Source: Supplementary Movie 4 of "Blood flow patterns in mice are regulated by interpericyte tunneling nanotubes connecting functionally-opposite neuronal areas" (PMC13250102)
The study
The authors use two-photon microscopy through the sclera of living, anaesthetised adult mice to image retinal capillaries. They study pairs of capillaries whose pericytes (contractile cells on the capillary wall) are joined by a thin tube, an interpericyte tunneling nanotube, and ask what these tubes do in local blood flow.

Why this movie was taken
It is an example of one connected pair around a flash of white light (1 s in the methods). Top row: Cap 01; bottom row: Cap 02. In each row, left, Lectin: TRITC-lectin injected into the eye, marking the vessel basement membrane; right, FITC: the green channel, apparently the injected fluorescein that fills the plasma, in which blood cells show as dark shadows. The printed clock runs from 0 to 5 s; a yellow square labelled Light refers to the stimulus, but whether it marks only the flash is not stated. The scale bar length is not given for the movie. The nanotube itself is not identified in these panels.

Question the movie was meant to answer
Does the diameter of each capillary change around the light stimulus, and how do the two compare?

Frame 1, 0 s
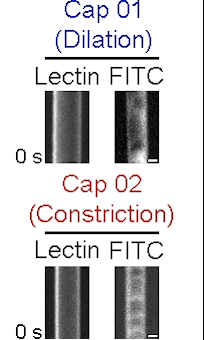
These are two retinal capillaries, each an endothelial tube wrapped in basement membrane and held by pericytes, whose actin-myosin tone helps set the lumen's width. When light drives retinal neurons, signals from neurons and glia are thought to lower pericyte calcium, so the pericyte relaxes and its capillary widens; a rise in calcium does the opposite. Because resistance climbs steeply as a narrow tube shrinks, and red cells must deform to pass, small changes could redirect flow. The experiment asks whether pericytes joined by a nanotube respond alike or in opposite directions. The printed "Dilation" and "Constriction" are the authors' outcomes, not something this frame shows.

At 0 s, with no light marker displayed, both capillaries are open and perfused. Lectin outlines two nearly parallel walls in each, with no local pinch, and Cap 01 looks slightly wider than Cap 02 if the scales match. Fluorescein-filled plasma occupies a narrower column within, probably because endothelium and its glycocalyx lie between basement membrane and plasma. Blood cells exclude the dye: in Cap 02 their shadows line up in single file with plasma gaps, while in Cap 01 they are more irregular. One frame cannot give their speed. Pericytes are unlabelled here, so their tone must be inferred from wall position.

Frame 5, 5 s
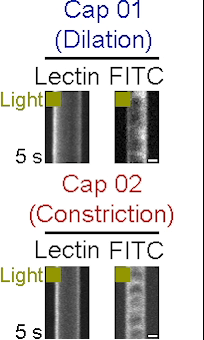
Both capillaries keep carrying blood, and neither has visibly changed calibre by the time the light marker is displayed. The lectin-marked walls of Cap 01 and Cap 02 keep nearly the same spacing and stay parallel, so any relaxation or contraction of their pericytes is too small to see here or has not yet moved the wall. If the marker shows the flash itself, little change would be expected: photoreceptors must signal through the retinal circuit, and pericyte calcium and actin-myosin tension must then shift, which in other studies takes from under a second to seconds.

Blood cells have meanwhile been replaced or rearranged. Their shadows in the fluorescein-filled plasma form new patterns, still roughly single file in Cap 02 and irregular in Cap 01. This turnover began before the marker, so it reflects ongoing perfusion rather than a light response, and these snapshots cannot give speed. Opposite responses in the pair are not yet evident.

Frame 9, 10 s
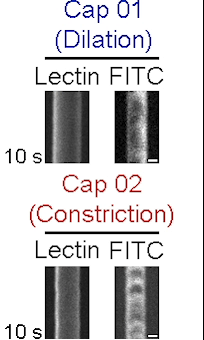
Neither capillary has clearly changed calibre now that the light marker has gone. The lectin-marked walls of Cap 01 and Cap 02 keep almost the same spacing, and the fluorescein-filled plasma columns are no wider or narrower. Cap 01's walls look softer, but a small focus shift could cause that, so it is not evidence of dilation. Cap 02's walls undulate faintly without a local pinch. Pericyte relaxation or contraction may still be developing, or may be too small to see here. Even a change of a few percent would matter, because resistance depends steeply on diameter (PMC10953087), so opposite responses remain untested rather than excluded.

Both lumens still hold plasma and blood cells, and the pattern of cell shadows keeps changing, so at least some cells are moving. In Cap 02 some shadows are arched across the lumen, probably red cells bent by shear as they pass in single file. The clock now reads beyond 5 s but advances in coarse steps, so response latency cannot be read from it.

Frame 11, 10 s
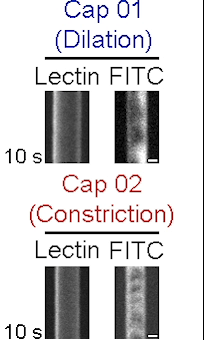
Neither capillary visibly changes calibre over this interval, so any shift in pericyte tone remains too small to see in these frames. The lectin-marked walls of Cap 01 and Cap 02 hold their spacing, and the fluorescein-filled columns keep their width. Cap 02's faint wall undulation has largely gone, so it was probably slight tissue motion rather than local pericyte contraction. Opposite responses in the pair are still not shown here.

The cell pattern changes while the clock still reads 10 s. In Cap 01 a brighter, cell-poor stretch of plasma now lies next to a dark cell shadow; which of them leads is unknown, because flow direction is not established. The shadows again lie toward one wall, with plasma brightest along the other. The red cells probably travel off-centre there, although an oblique optical section could look the same. Cap 02's arched shadows have given way to smaller, closely spaced ones, consistent with different cells or orientations. This is not evidence of altered flow.

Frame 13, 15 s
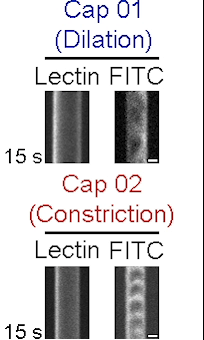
Both capillaries stay open at 15 s, and neither has visibly dilated or constricted. The lectin-marked walls and the plasma columns keep their widths to within about 1-2% of the pre-light state, so any change in pericyte tone is small. Either the response is only a few percent of diameter or it has not yet developed. A longer comparison with the pre-light widths is needed to tell.

In Cap 02 about four evenly spaced, arched shadows now fill the segment, separated by plasma. The arch fits red cells folded into a parachute-like form in single file. Several shadows lie close to where earlier images had them, though. Freely passing cells should not keep a fixed position, so either cells pause here or each image has been combined or aligned from many scans, and shadows cannot be read simply as a cell count at one instant. In Cap 01 cells have replaced the bright, cell-poor plasma, and a tapered shadow again leaves brighter plasma along one wall, consistent with off-centre cells. Neither pattern shows that flow has been redirected.

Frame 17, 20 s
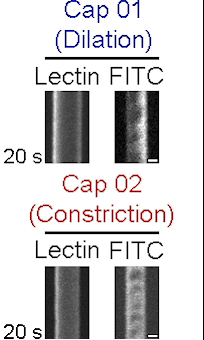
Cap 01 remains close to its resting calibre at 20 s, while Cap 02's wall may be starting to close in by a very small amount. Cap 01's lectin walls are within about 1% of their pre-light spacing. Cap 02's lie about 1.5% closer together than before light, but the change has crept in gradually while the wall signal fades, and its plasma column keeps its width. This is too little to call pericyte contraction. If the marker at 5 s was the flash, about 15 s have passed, and a clear opposite response has still not appeared.

Blood cells in Cap 01 now lie mostly along one side, leaving an almost continuous cell-poor plasma layer along the other wall. This repeated skew is consistent with off-centre travel, perhaps inherited from an upstream branch that divides cells and plasma unevenly, though an oblique section remains possible. The layer lies inside an almost unchanged wall, so it is not dilation. In Cap 02 the arched shadows have given way to about five smaller, rounder ones; this does not show slower flow.

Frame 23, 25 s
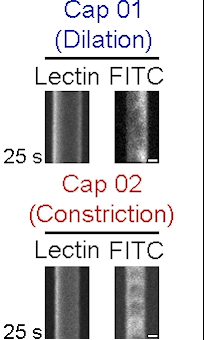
Cap 02 becomes slightly narrower by 25 s, while Cap 01 stays near its resting calibre. Cap 02's fluorescein-filled column is now about 3-4% narrower than before light, a shift that appears within the 25 s images, and its lectin walls are about 2% closer together. That direction fits a rise in pericyte tone. Softer focus alone should broaden the plasma edges, but the lectin haze across the lumen has risen and the walls have faded, so the optical plane may have moved off the widest part of the tube. Cap 01's walls are within about 1.5% of baseline, so it shows no clear dilation yet.

In Cap 01 the cell-poor plasma layer is dimmer and interrupted, as cell shadows reach farther across the lumen, yet plasma still tends to be brightest along the same wall. In Cap 02 two well-separated shadows are clearest, with a long plasma stretch beside them. Upstream supply may be uneven, but shadow spacing is not a reliable cell count here, and the arrangement does not itself show constriction.

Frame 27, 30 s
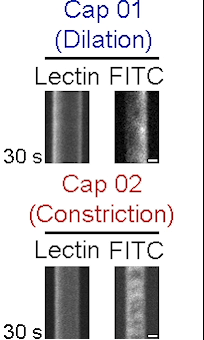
The two capillaries begin to move in opposite directions, by very small amounts. At 30 s Cap 01's lectin walls lie about 1-3% farther apart than before light, mainly because its dimmer wall sits farther out. Cap 02's walls remain about 2% closer together and its plasma column about 3-4% narrower. The directions fit relaxation of one pericyte and contraction of the other, about 25 s after the marker. Both vessels also look softer: blur alone does not reproduce either change, but movement of the optical plane through a tube could change its apparent width.

Cap 02 again shows several small, closely spaced shadows, some slanted, inside this slightly narrower column, so the previous sparse pattern was brief and did not track calibre. The slant may be tilted or overlapping cells, or motion during scanning. In Cap 01 plasma is brightest along the same wall and dim on the other side. The dim side makes the column look narrow, yet its outer edge lies slightly farther out, so crowded red cells probably exclude dye there.

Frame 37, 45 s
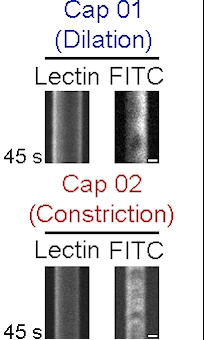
Cap 01 ends slightly wider and Cap 02 slightly narrower than before light, the directions the authors label. By 40-45 s Cap 01's lectin walls are about 3% farther apart, evenly along the segment. Cap 02's walls are still about 2% closer and its plasma column about 3% narrower. This fits one pericyte relaxing while the other tightens, and small changes count: in an ideal tube 3% more diameter lowers resistance by about 11%, and 3% less raises it by about 13%. The shift is slow and still present about 40 s after the marker, so drift of focus or vessel tone cannot be excluded, although Cap 01's walls are sharper again while its widening remains.

Cap 02 carried fairly regular shadows for most of the interval, then one clear arched shadow with fainter mottling. Its calibre did not change in step with this, so cell spacing is not a readout of tone. In Cap 01 a compact cell shadow, probably a red cell, lies near mid-lumen, so cells do not always hug one side. Plasma stays brightest along the same wall, and an oblique section may explain part of that skew.

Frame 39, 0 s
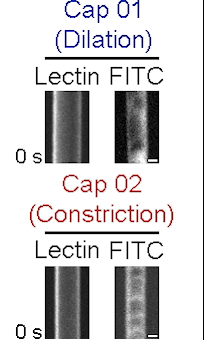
The clock has gone back to 0 s and the same blood-cell arrangement has returned in both vessels, so the movie has restarted as a replay. The change from 45 s is therefore a comparison between late and pre-light states, not a sudden response.

That comparison shows opposite small shifts. Cap 01 was about 3% wider between its lectin walls at 45 s than at this pre-light state, as if its pericyte had relaxed. Cap 02 was about 2% narrower between its walls and about 3% narrower in its plasma column, as if its pericyte had tightened. In each vessel most of the difference lies at the dimmer lectin wall, while the brighter one stays nearly in place. Late edges were softer, and one recording cannot separate a light response from slow drift in tone or focus.

Red cells in Cap 02 again form a regular single file, while in Cap 01 dark cell shadows lie next to a bright, cell-poor stretch of plasma. This arrangement belongs to the replayed start and does not show that flow has recovered.

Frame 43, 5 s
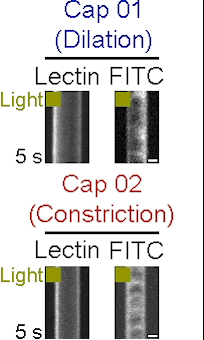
Neither capillary changes calibre between the pre-light state and the light marker, so neither pericyte has visibly shifted its tone yet. The lectin-marked walls of Cap 01 and Cap 02 stay the same distance apart to within about 1%, and the plasma columns keep their edges. This is the first pass shown again, not a second trial. Neither Cap 01's widening nor the narrowing of Cap 02's plasma column seen late in the first pass is present here, so both developed after this point. Cap 02's walls differ slightly from 0 s, by too little to place an onset.

The cell pattern changes before the marker appears, which makes such changes part of the baseline. Cap 02 briefly shows a cell-poor stretch, then about four shadows in single file again, some of them arched. In Cap 01 the shadows lie mainly toward one wall, with brighter plasma along the other; off-centre travel and an oblique section both remain possible.

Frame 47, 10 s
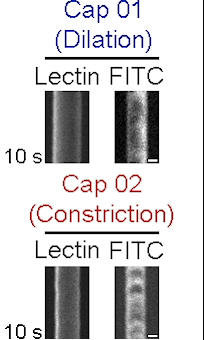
Neither capillary has clearly changed calibre just after the light marker, so no shift in pericyte tone can be read from the walls. The lectin-marked walls of Cap 01 lose sharpness while their outer edges stay in place, and its fluorescein-filled column keeps its edges. Cap 02's walls undulate slightly but show no overall narrowing. Any light-driven relaxation or contraction is either still building or only a few percent of diameter.

The same softer Cap 01 walls, faintly wavy Cap 02 walls and arched red-cell shadows were seen at this point in the first pass, as a replay requires, and give no independent support.

In Cap 02 a brighter, cell-poor stretch of plasma came and went before strongly arched shadows appeared, probably cells bent as they passed. The plasma column stayed as wide throughout, so the change in cell pattern was not caused by local constriction; uneven cell supply is one possible cause.

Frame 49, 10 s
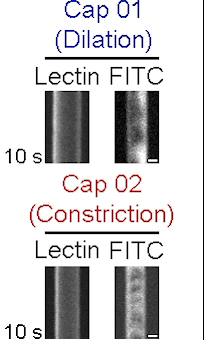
Neither capillary changes calibre while the clock stays at 10 s, so the pericytes show no resolvable change in tone. The lectin-marked walls of Cap 01 and Cap 02 keep their spacing and the plasma columns keep their edges. Cap 02's walls straighten again without clearly moving closer together, which fits slight tissue motion better than local contraction.

The distribution of cells changes inside these stable tubes. In Cap 01 a compact cell shadow now lies beside a bright, cell-poor stretch of plasma, which spans more of the lumen where cells are sparse. In Cap 02 the strongly arched shadows have given way to smaller, closely spaced ones, consistent with different cells or different orientations of the cells.

Both patterns repeat the first pass and add no independent evidence about opposite responses.

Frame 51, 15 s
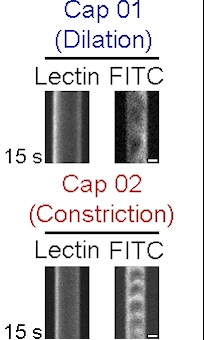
Neither capillary has clearly dilated or constricted by 15 s, about 10 s after the marker. The lectin-marked walls of Cap 01 and Cap 02 keep their spacing to within about 1% of the pre-light state and the plasma columns keep their edges, so any difference in pericyte tone between the pair is still too small to resolve.

Cap 02 holds about four evenly spaced, arched shadows in its mid-lumen, with brighter plasma between them and along both walls. Such a plasma sleeve is expected when deformed red cells travel centrally, and in other capillaries it lubricates their passage. In Cap 01 cell shadows now interrupt the very bright, cell-poor plasma; a tapered shadow leaves plasma brightest along one wall only, so cell position or the optical section still differs between the two vessels.

These patterns are the first pass at 15 s shown again, not a second trial.

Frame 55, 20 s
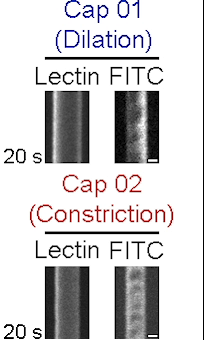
Cap 01 stays within about 1% of its resting calibre by 20 s, about 15 s after the marker. Cap 02's lectin walls are about 1.5% closer together than before light, while its plasma column keeps its width, so a change in pericyte tone is still not established in either vessel.

What changes most is how blood cells and plasma share the lumen. In Cap 01 plasma was fairly even across the vessel. It then brightened along part of one wall and now forms a nearly continuous, scalloped layer there, with cell shadows crowded on the other side. A fixed oblique section alone should not vary this much, so shifting cell positions must contribute, although the section may still favour that side. In Cap 02 the arched shadows have given way to about five smaller, rounder ones. Nothing here shows whether supply from upstream or the way cells are oriented produced that change.

Both patterns repeat the first pass, as a replay must, so they add no new evidence for opposite responses.

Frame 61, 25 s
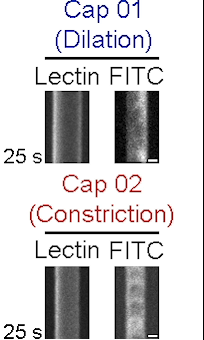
Cap 02 narrows slightly by 25 s, while Cap 01 stays near its resting calibre. Cap 02's plasma column falls to about 3-4% below its pre-light width between the two 25 s images, and its lectin walls are about 2% closer together. This fits a small rise in pericyte tone, although brighter lectin haze across the lumen leaves a shift of the optical plane possible. Cap 01's walls remain within about 1.5% of baseline.

Inside Cap 01 the scalloped plasma layer first broadened into the lumen between cell shadows, then broke up, and dye is now spread more evenly. The column therefore looks fuller, but its walls have scarcely moved, so this is mainly a change in cell packing. The skew weakens yet survives at both ends of the segment, consistent with cell position and optical section both contributing.

In Cap 02 the shadows faded to faint mottling, sharpened into arches, then thinned to two clear cells separated by plasma. The mottling preceded the narrowing, so cell pattern does not simply follow calibre. All of this is the first pass replayed.

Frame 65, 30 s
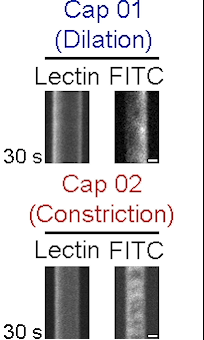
Cap 01 begins to widen while Cap 02 stays narrowed at 30 s, about 25 s after the marker. Cap 01's lectin walls are now about 1-3% farther apart than before light, depending on whether wall centres or outer edges are followed. Its dim plasma edge also reaches slightly farther out. Cap 02's plasma column is about 3-4% below its pre-light width and its lectin walls about 2% closer. Opposite shifts in pericyte tone would produce this, but both vessels have softer walls, so movement of the optical plane remains an alternative.

In Cap 01 blood cells again exclude dye from one side, leaving plasma brightest along the other wall. In Cap 02 the two separated shadows give way to several closely spaced, slanted ones. Shadows reappear while the column remains narrow, so a calibre change is not needed to explain them. As a replay, this repeats the first pass and is not a second demonstration.

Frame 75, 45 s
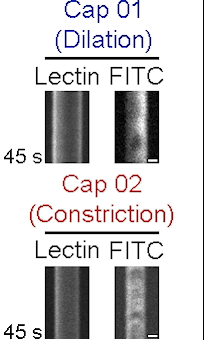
Cap 01 widens a little further between 30 and 45 s, while Cap 02 remains slightly narrowed. By 40-45 s Cap 01's lectin walls are about 3% farther apart than before light, and this holds as their sharpness fluctuates. Cap 02's walls stay about 2% closer together and its plasma column about 3% narrower on average. These are the labelled directions, as if one pericyte had relaxed and its partner tightened. They remain one replayed recording, so slow drift in tone or optical plane is not excluded.

Blood cells keep changing their pattern inside these tubes. In Cap 01 broad, bright plasma gaps alternate with dimmer, cell-crowded stretches, ending with a compact cell shadow near mid-lumen. In Cap 02 a fairly regular single file thins to one clear arched shadow and faint mottling, without a matching change in calibre.

In an ideal tube a 3% wider lumen lowers resistance by about 11% and a 3% narrower one raises it by about 13%, so shifts barely visible by eye could still redistribute flow (the law is set out for capillaries in PMC10953087). Flow itself is not measured here.

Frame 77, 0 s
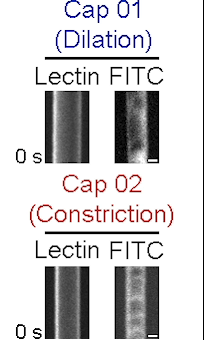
The clock has returned to 0 s with the same blood-cell pattern, so this is another replay. The difference from 45 s compares a late state with the pre-light one; it is not a sudden response.

Cap 01 is again narrower at baseline than at 45 s. Its lectin-marked walls lie about 3% closer together, and the dim edge of its plasma column lies farther in. This fits a pericyte that had relaxed slightly by 45 s. Cap 02 shows the reverse: at baseline its walls are about 2% farther apart and its plasma column about 3% wider than at 45 s, as if its pericyte had tightened. Late edges are softer in both vessels, but blur would not make Cap 02's column narrower. A change in optical plane could still mimic either shift.

Cap 02's regular single file here, against sparser shadows at 45 s, reflects how cells are arranged or recorded, and need not follow pericyte tone.

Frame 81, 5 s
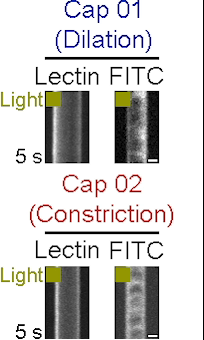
Cap 01 and Cap 02 both hold near their resting calibre up to the light marker, so neither pericyte has visibly changed its tone. Below the marker, the lectin-marked walls keep their spacing to within about 1% and the fluorescein-filled columns keep their edges. Cap 01 is therefore still at its narrower baseline and Cap 02 at its wider one. The opposite shifts found late in the earlier passes arose after this point, as light-evoked pericyte responses would. Timing alone does not prove that cause, because slow drift in vessel tone or focus in this one recording could do the same.

The cell patterns change in both vessels before any calibre change. In Cap 02 the regular file gives way to a cell-poor stretch at one end of the segment, then about four shadows occupy it again. In Cap 01 the shadows shift toward one wall, leaving brighter plasma along the other. The sequence matches the earlier passes, so it is replayed baseline and not a new trial.

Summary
Pericytes set capillary calibre through actin-myosin tone. In other work, pericyte pairs joined by nanotubes showed synchronised calcium transients and opposite diameter changes to light (reviewed in PMC12321763). Here both capillaries stay open and filled with plasma and cells. From 0 s to the light marker at 5 s, both hold their calibre to within about 1%. Cap 01 stays close to that until about 25 s, apart from blurring near 10 s, then widens slowly: its lectin walls are about 3% farther apart by 40-45 s. Cap 02's lectin walls creep inward to about 2% closer, and its plasma column becomes about 3% narrower from 25 s onward. Blood cells appear as single-file shadows in Cap 02 and irregular, often one-sided ones in Cap 01. Their patterns change even before light. The later passes are exact replays, so this is one recording, not several trials.

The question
The movie answers partly. The two capillaries shift in opposite directions, as the authors label them, but by only 2-4%, too little to see reliably by eye. Cap 01's widening is best supported by its lectin walls, along the whole segment, and survives comparison with equally blurred pre-light images; its plasma edges are too dim to add much. Cap 02's narrowing is seen in both labels, and blur would widen its plasma column. The weak points are its gradual start, which has no clear onset after light, and fading walls with a temporary rise in luminal lectin haze, which suggest the optical plane moved. Earlier work found that volume imaging gave light-evoked dilation similar to single planes (PMC8851476), but this movie has no stack. One recording without an unstimulated control cannot tie these shifts to light, pericytes or the nanotube, none of which it reports directly. Repeated flashes, dark trials and stacks are needed.

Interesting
1. Opposite changes of 3% would lower resistance by about 11% in Cap 01 and raise it by about 13% in Cap 02, in an ideal tube. Flow could therefore be redistributed by wall movements hidden from the eye. Confidence is moderate for the directions, low for the flow. Red-cell flux by line scan in both capillaries, in light and dark trials, would test it.

2. Cell shadows recur near the same places in image after image, most clearly in Cap 02, more than randomly passing cells should. Cells may pause at preferred sites, or each image may be combined or aligned from many scans. I am confident of the recurrence, not its cause. Shadow length also depends on scan speed and direction (PMC6610068), so shadow counts here are not cell supply. The unaveraged scans would settle it.

3. The space between lectin walls and plasma is larger in Cap 01 than in Cap 02, and lies mostly at one wall in each vessel. Endothelial or glycocalyx thickness, a pericyte within the basement membrane, or off-centre cells might explain it. Confidence is low, because channel misalignment or an oblique section could mimic it. Registered three-dimensional imaging with endothelial, pericyte and glycocalyx labels would test it.

